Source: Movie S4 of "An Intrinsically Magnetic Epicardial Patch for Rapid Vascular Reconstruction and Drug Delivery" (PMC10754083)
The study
The authors 3D-print a magnetic patch (MagPatch) to be placed on the heart surface after myocardial infarction, and test it in culture and in rats. It has three black bottom layers of PGS elastomer mixed with NdFeB magnet particles and a white top layer of PGS-PCL. Crossed filaments form a grid, with about 700 µm between filament centres.

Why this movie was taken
It is part of the biocompatibility tests of the patch material. Primary cardiac myocytes (heart muscle cells) were co-cultured with the patch and filmed within its grid. The movie opens with a title card, and the later picture is labelled "MagPatch". The view appears to be plain transmitted light, with no fluorescent marker mentioned. Whether another condition is also shown is unsure. The species of the cells (probably rat), time in culture, frame interval, playback speed and scale are not given in the available text. No clock or scale bar is seen in the first and last frames.

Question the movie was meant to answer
How do primary heart muscle cells look and behave when cultured with the MagPatch?

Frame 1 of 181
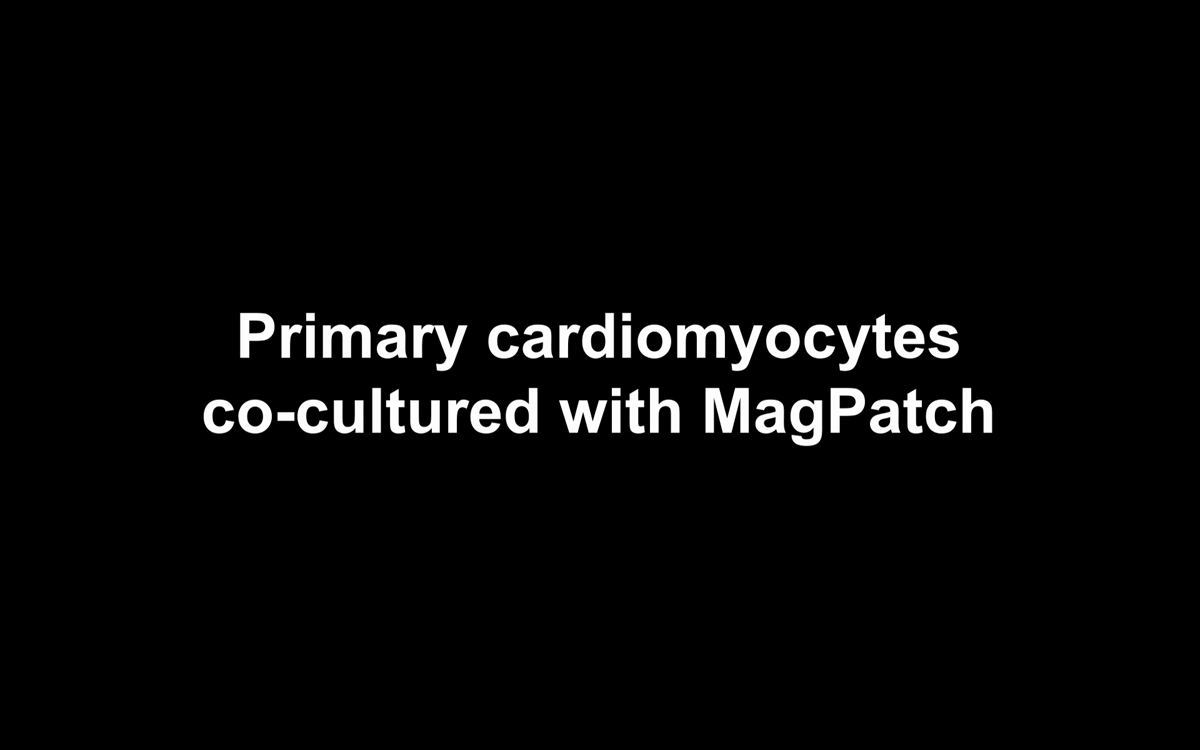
The system is a culture of primary cardiomyocytes, heart muscle cells taken directly from tissue (probably rat), sharing a dish with a printed magnetic elastomer grid meant for the infarcted heart's surface. In such cultures generally, healthy myocytes attach, spread and rebuild their sarcomeres, and many beat without outside pacing. Each beat starts with a membrane action potential: calcium enters through L-type channels, triggers further release from the sarcoplasmic reticulum through ryanodine receptors, and lets myosin pull on actin. SERCA and the sodium-calcium exchanger then clear the calcium and the cell relaxes. Gap junctions pass the depolarization between neighbours, so connected cells can beat together.

Beating is therefore a demanding test of the patch, because it needs intact membranes, ATP supply, calcium handling and adhesion all at once. Harmful leachates from the PGS or NdFeB, or mechanical disturbance by the filaments, could appear as rounding, detachment, or weak or irregular beating. Continued beating would argue against strong acute toxicity, but without a patch-free control it could not exclude subtler effects.

The cells' present state is unknown: this frame is only a title card naming cardiomyocytes co-cultured with MagPatch, so neither their shape nor their contraction can be judged yet.

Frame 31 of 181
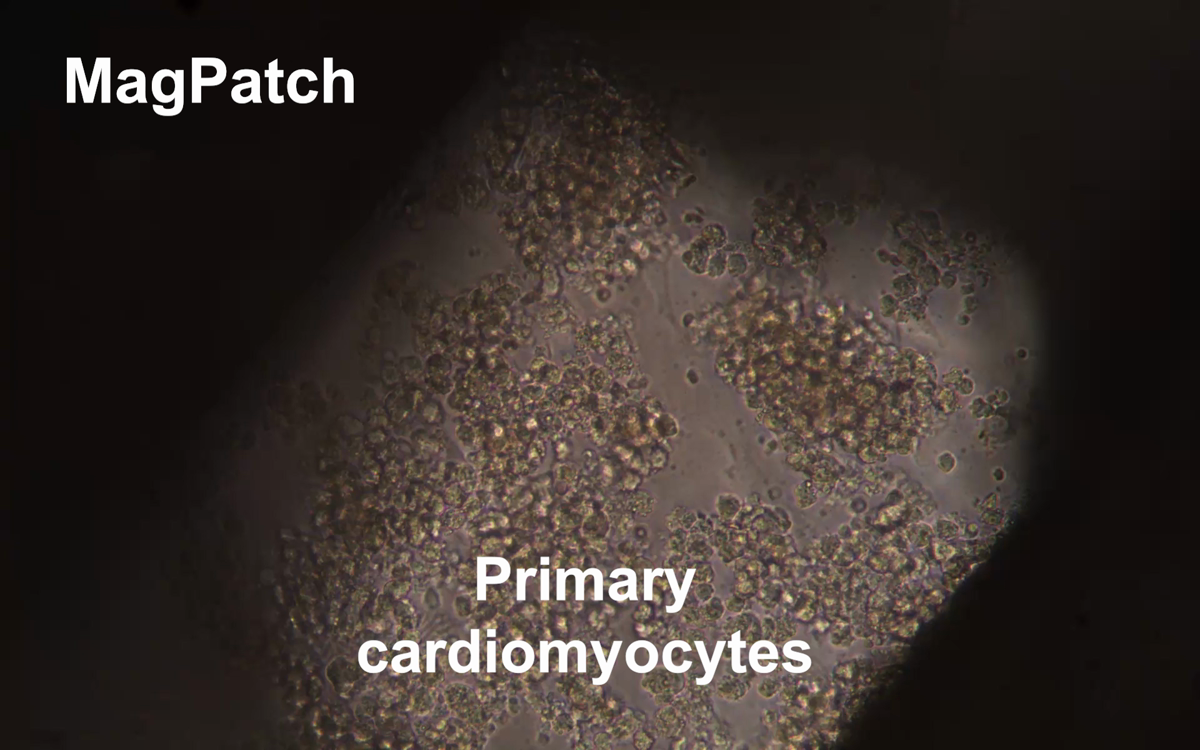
The cardiomyocytes have gathered into dense, partly multilayered islands within an opening of the patch, whose NdFeB-filled filaments block the light around them. Myocytes generally hold together through N-cadherin junctions, and connexin-43 channels can couple them electrically. The tight packing would allow such contacts here, but it does not show that they have formed.

Most individual cells are rounded and granular rather than flat and elongated, with bare substrate between islands. Refractile mitochondria and myofibrils could produce some of that granularity, and recently isolated myocytes often stay round until integrins anchor them and they spread. Blebbing, dying cells or debris from the isolation could look similar, so this shape alone neither establishes health nor implicates the patch.

Cells lie close to the filament edges without an obvious cleared zone, which offers weak evidence against strong local toxicity. This is the first view of the cells, so contraction cannot yet be judged.

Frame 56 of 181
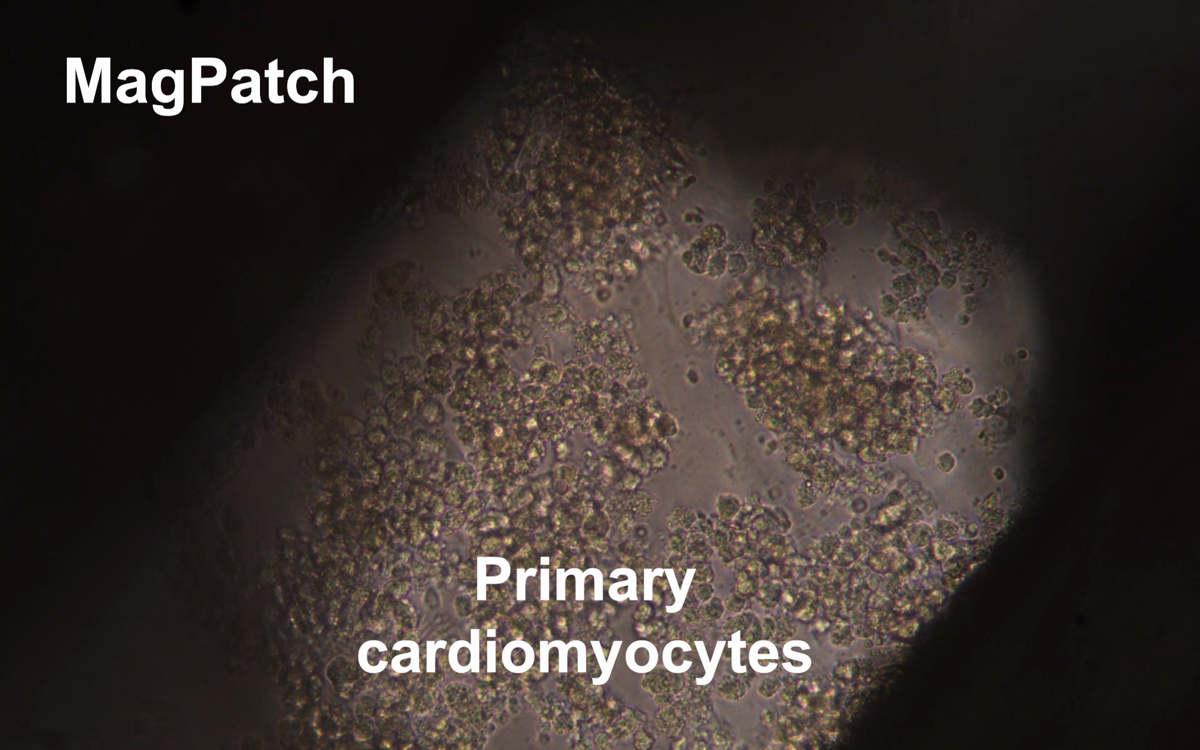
The myocyte island in the narrow corner of the opening beats once in this interval. At about frame 45 its cells move together by roughly a tenth of a cell width, up to a fifth in places, in a twisting motion that carries cells on opposite sides of the island different ways. They are halfway back by frame 49 and close to their starting places by frames 52–56. This fast departure with slower recovery is what shortening followed by calcium removal and relaxation would produce, and settling would not reverse.

The large cell mass in the middle of the opening follows. It is still while the corner island is at its peak, then shifts by a few hundredths of a cell width at frame 49 and relaxes by frame 56. The delay shows that it is not simply dragged along by the corner's peak movement. A conducted action potential, triggering by mechanical pull, or a separate pacemaker in each group could all give this order.

The island across the gap and the small clusters beside the filaments stay in place, so stage drift and refocusing are excluded. Working excitation-contraction coupling is therefore probable in at least some myocytes beside the patch. The frame interval is unknown, so one beat cannot be turned into a rate.

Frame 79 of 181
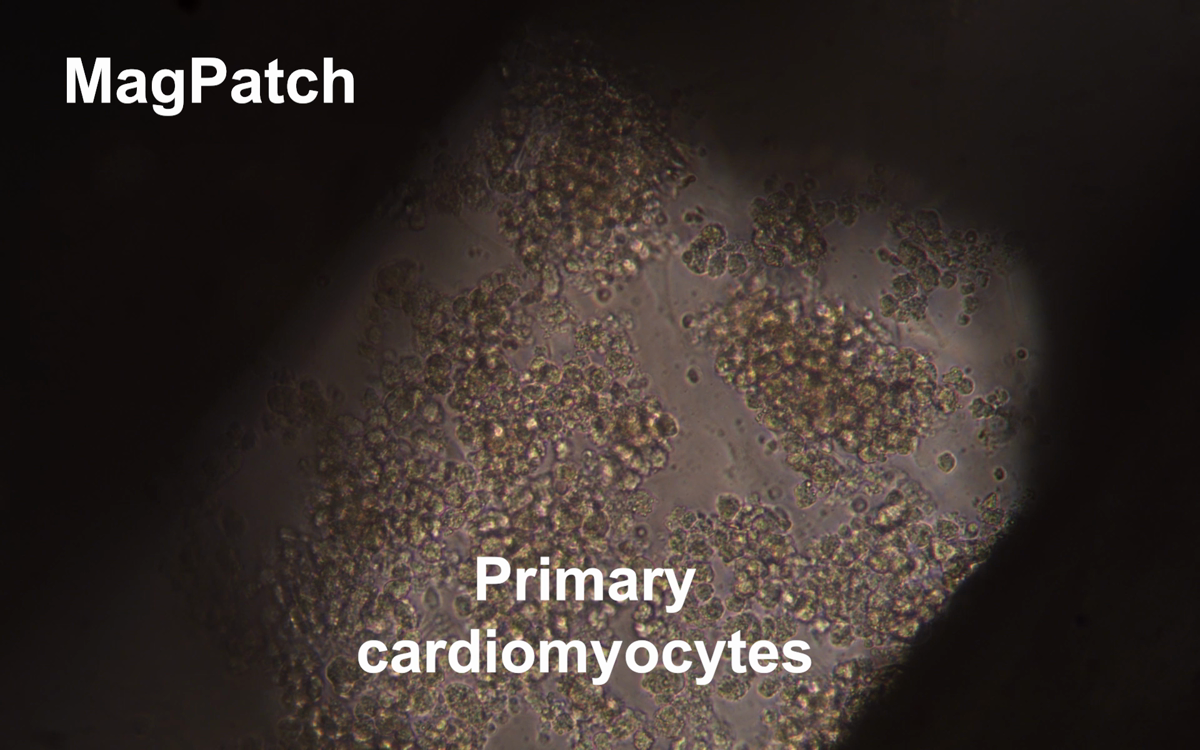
The narrow-corner myocyte island contracts again at about frame 66, some 21 frames after its first beat. It holds the same shifted, twisted arrangement until frame 72 and then returns nearly to rest by frame 77. The middle mass begins to move at frame 70, peaks at frame 73 and is almost relaxed by frame 79. The repeat, in the same order, suggests spontaneous rhythmic firing and some link between the two groups. Gap junctions through the cells lying between them are one candidate. Mechanical triggering is another, since separated cardiac spheroids can synchronise through a shared mechanical support alone (PMC8313529).

The island across the gap and the rounded cluster near the filament keep their positions through both movements. Their myocytes may be uncoupled, unable to shorten visibly, or not viable.

The gap between islands is not entirely bare: it contains faint, thin lines that stay in place. They may be edges or processes of very flat, spread cells, perhaps cardiac fibroblasts, which commonly accompany primary myocyte preparations. Without a marker, matrix strands or marks on the dish are equally plausible, so they do not yet show that cells are spreading well beside the patch.

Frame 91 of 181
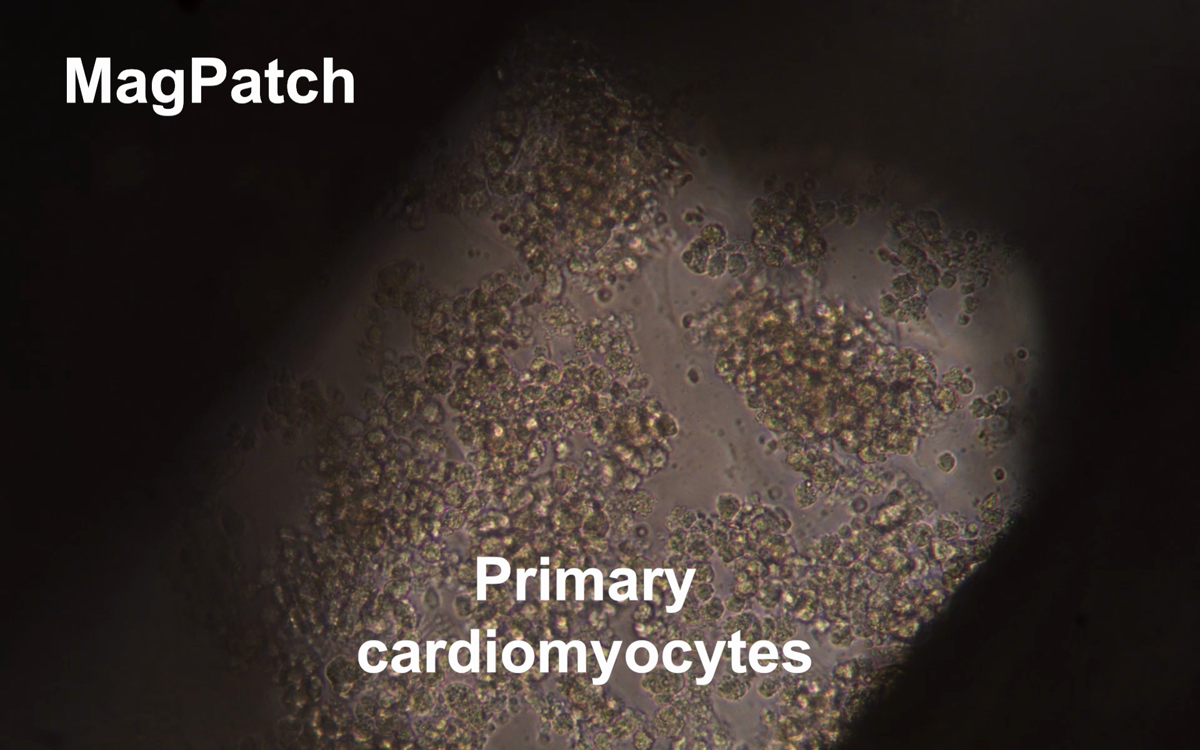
The narrow-corner myocyte island starts its third contraction at the end of this interval. Its cells rest from about frame 80, stir slightly at frame 87, then shift abruptly at frame 91 into the arrangement they took in the two earlier beats. The cluster across the gap, small rounded groups and faint lines on the substrate stay in place, which argues against stage drift or a general focus change.

Three onsets, at about frames 45, 66 and 91, with full rest between them, are what a spontaneously firing group of myocytes would give. The sudden onset and reproducible pattern fit calcium-triggered shortening of many cells nearly together, so coupling within this island is probably good. The layered cells may include passive neighbours carried by the active ones.

The middle mass, still relaxed, has not yet followed. In both earlier cycles it moved a few frames later, so its stillness here fits that delay rather than silence. The other islands again show no beat.

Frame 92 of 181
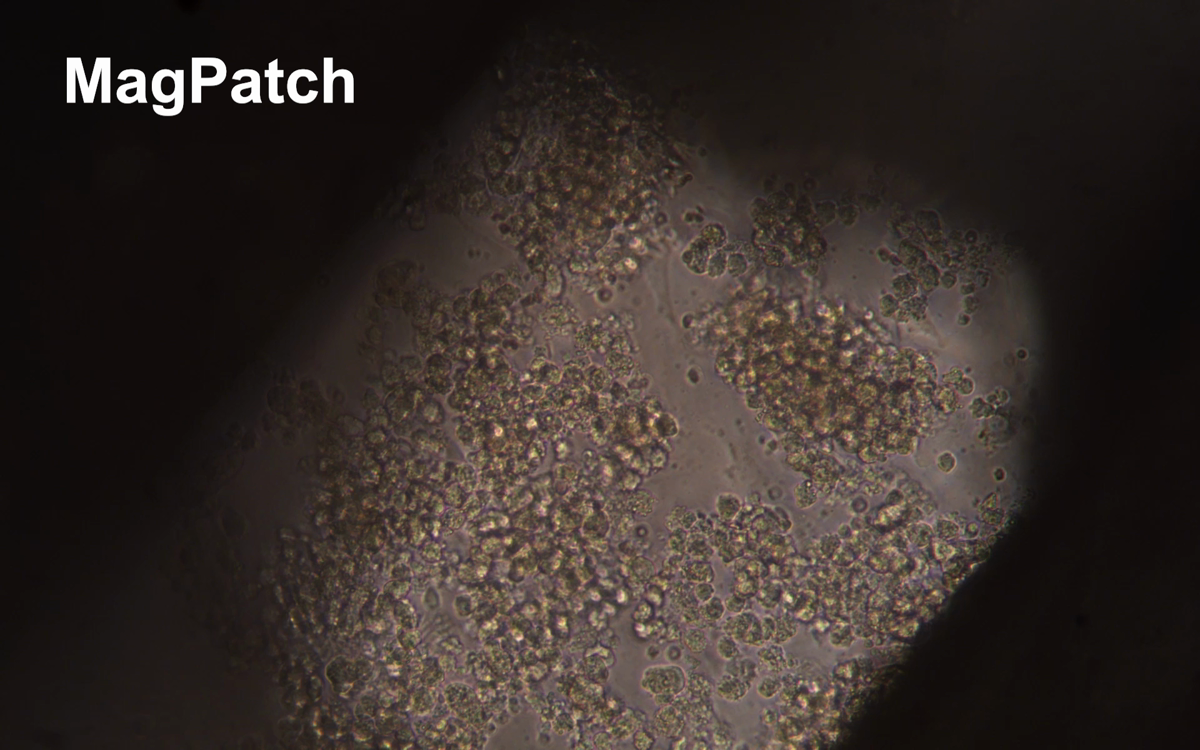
The narrow-corner myocyte island is still contracted: its cells hold the arrangement reached at frame 91. The lack of movement over this single-frame step therefore reflects a sustained moment of the beat, not rest, although the movie also repeats each picture for a few frames. The caption's removal only uncovers cells that were already there, and the middle mass beneath it has not yet moved with this beat.

The uncovered cells are mostly rounded and granular, packed in layers in some places and loosely clustered around bare substrate in others. The earlier picture of limited spreading therefore holds across the middle of the opening, not just beside the filaments. Since at least some of the islands beat, rounding does not by itself mean that cells are dead.

A spindle-shaped body and fine, roughly parallel lines in one small gap may belong to spread cells under or between the clusters, probably fibroblasts or flattened myocytes, but matrix strands could look the same. Rounding this widespread could reflect isolation, crowding or poor health, and does not by itself implicate the patch.

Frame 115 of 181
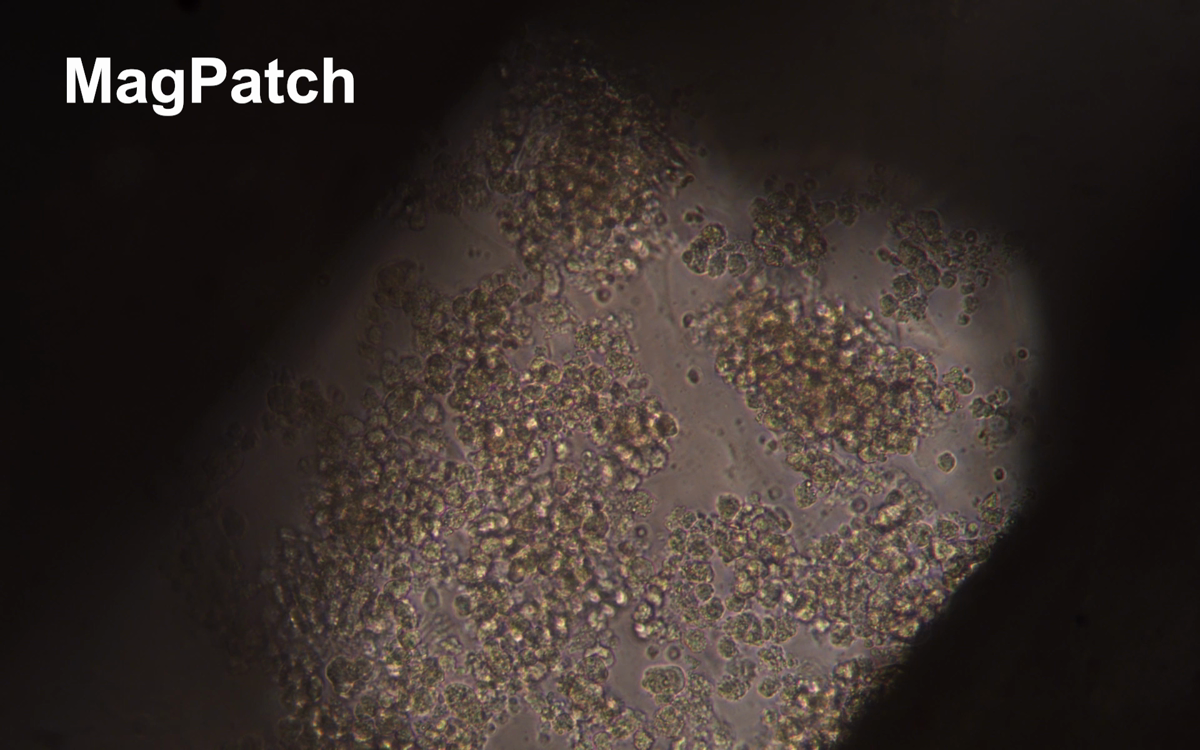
The narrow-corner myocyte island completes its third beat and makes a fourth. Its cells relax from frame 94 and rest by frame 101, begin shifting again at frame 108, reach their peak at frame 112 and are mostly recovered at frame 115. The cycle of departure, recovery and rest is now clear, and the small rounded groups beside the island do not move with it.

The middle mass, now free of the caption, also beats. It slides together by a few hundredths of a cell width, away from the gap, at frames 94–97, relaxes by about frame 101 and contracts again at frame 115. Each time it moves about one captured picture after the corner island, for the fourth cycle running.

That fixed order suggests that excitation, or a mechanical trigger, passes from the corner through the cells between them, although a shared hidden pacemaker is possible. The lag is about a fifth of the cycle, long for direct myocyte coupling if they beat near once a second. Poorly coupled cells or fibroblasts in the path could contribute: in a culture model, one fibroblast between two myocytes slowed propagation more than tenfold (PMC3123623).

The island across the gap remains still, and no cell visibly detaches or bursts beside the patch.

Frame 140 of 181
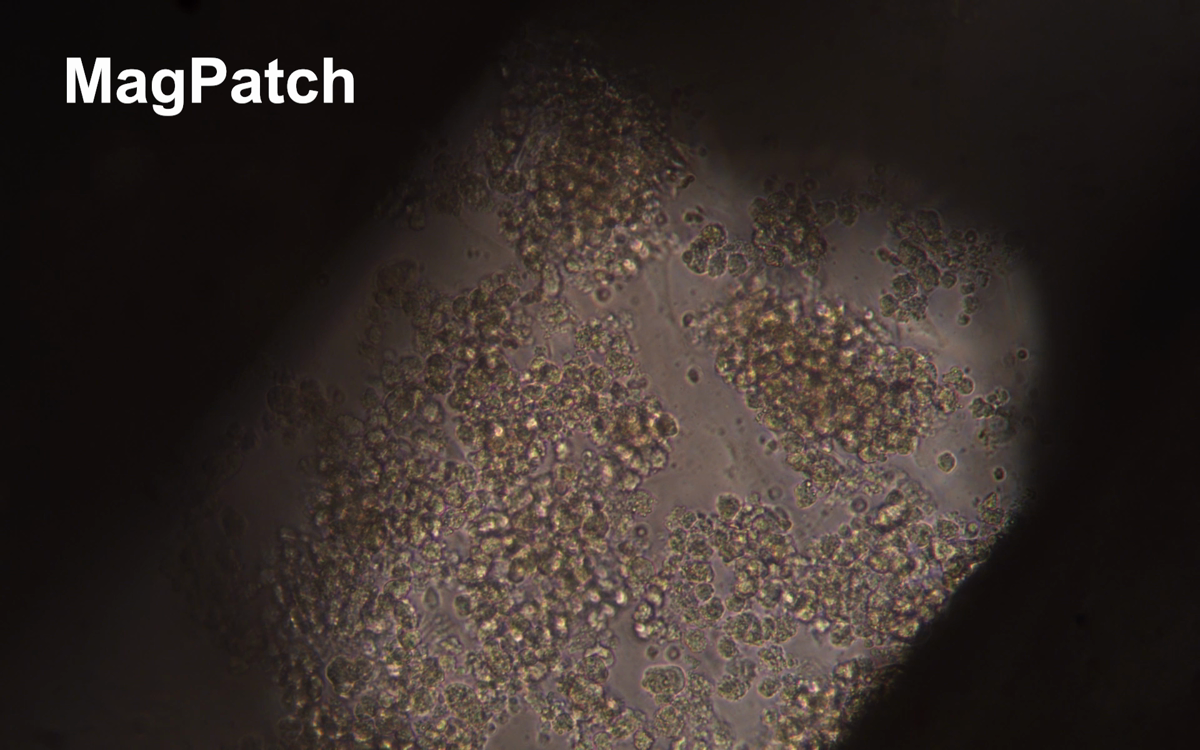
The narrow-corner myocyte island and the middle mass keep their linked rhythm. The corner island rests by about frame 122, contracts at frame 133 and is almost relaxed by frame 140. The middle mass relaxes from its previous beat by frame 122, starts again at frame 136 and is at its peak at frame 140. At this moment one group is therefore near the end of relaxation while the other is contracted. With the order unchanged, a delayed link between them remains the best reading.

Other myocytes now show weaker activity. Cells against the filament edge beyond the gap shift briefly at frames 119–124. The large island across the gap, silent until now, twists by about a hundredth of a cell width at frame 125 and returns by about frame 136. Cells along the shaded filament shift slightly at frame 125 too. These small movements do not keep time with the corner island, so they are probably separate, infrequent firing in poorly coupled groups, although passive pull cannot be excluded for the weakest.

No cell clearly spreads, detaches or bursts near the filaments. Contraction and relaxation so close to the magnetic elastomer argue that some myocytes there retain membrane excitability and calcium handling.

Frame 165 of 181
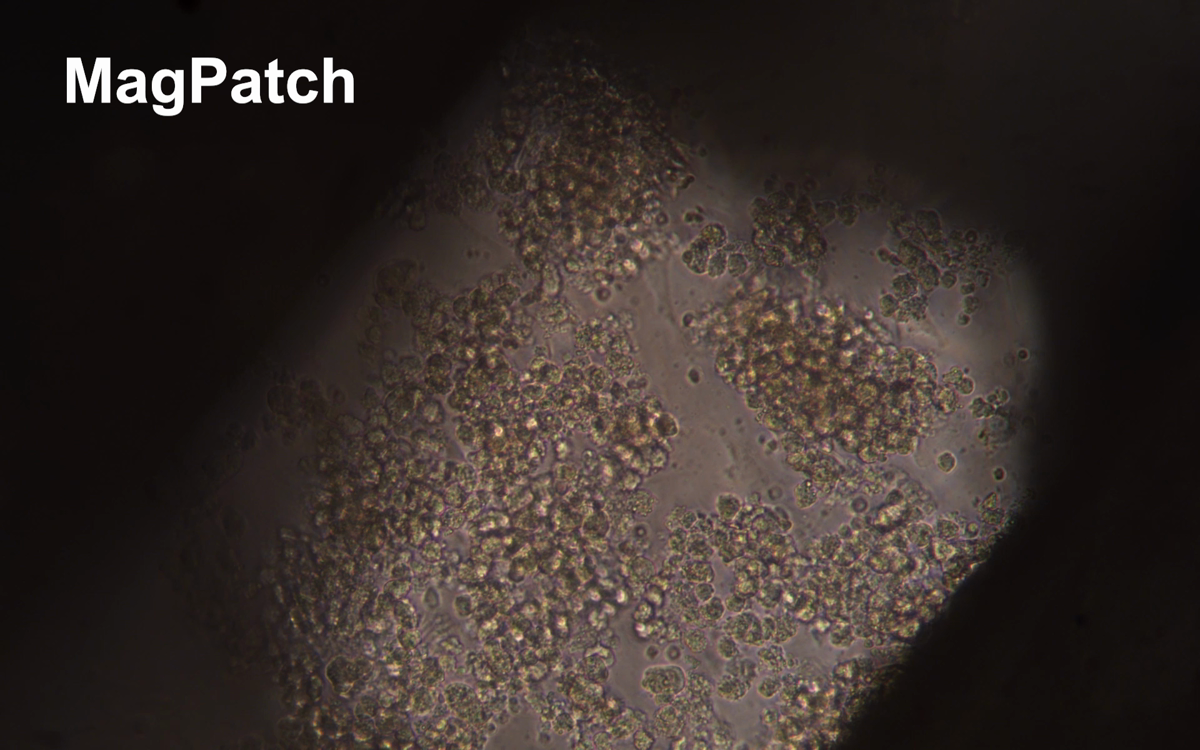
The cardiomyocytes beat in three places during this interval. The middle mass relaxes from its previous beat by frame 146. The narrow-corner island contracts at about frame 154 and relaxes from frame 160, and the middle mass again follows, contracting at frame 160 and largely recovering by frame 165. The order and approximate spacing match the earlier cycles.

The cells against the filament edge beyond the gap now twist as a group at frame 146, by a few hundredths of a cell width. They move back slowly, more than halfway by frame 154 and mostly by frame 160. This onset falls between beats of the corner island, so the group is probably driven by its own pacemaker cells or by a much slower path. Its prolonged relaxation could reflect slow calcium removal or the mechanics of a loose aggregate; the movie cannot tell which.

The large island across the gap shows no second twist and keeps its margins and neighbours. Its brief earlier movement therefore looks infrequent rather than rhythmic. The cells near the filaments do not visibly detach or burst, and spreading has not visibly advanced.

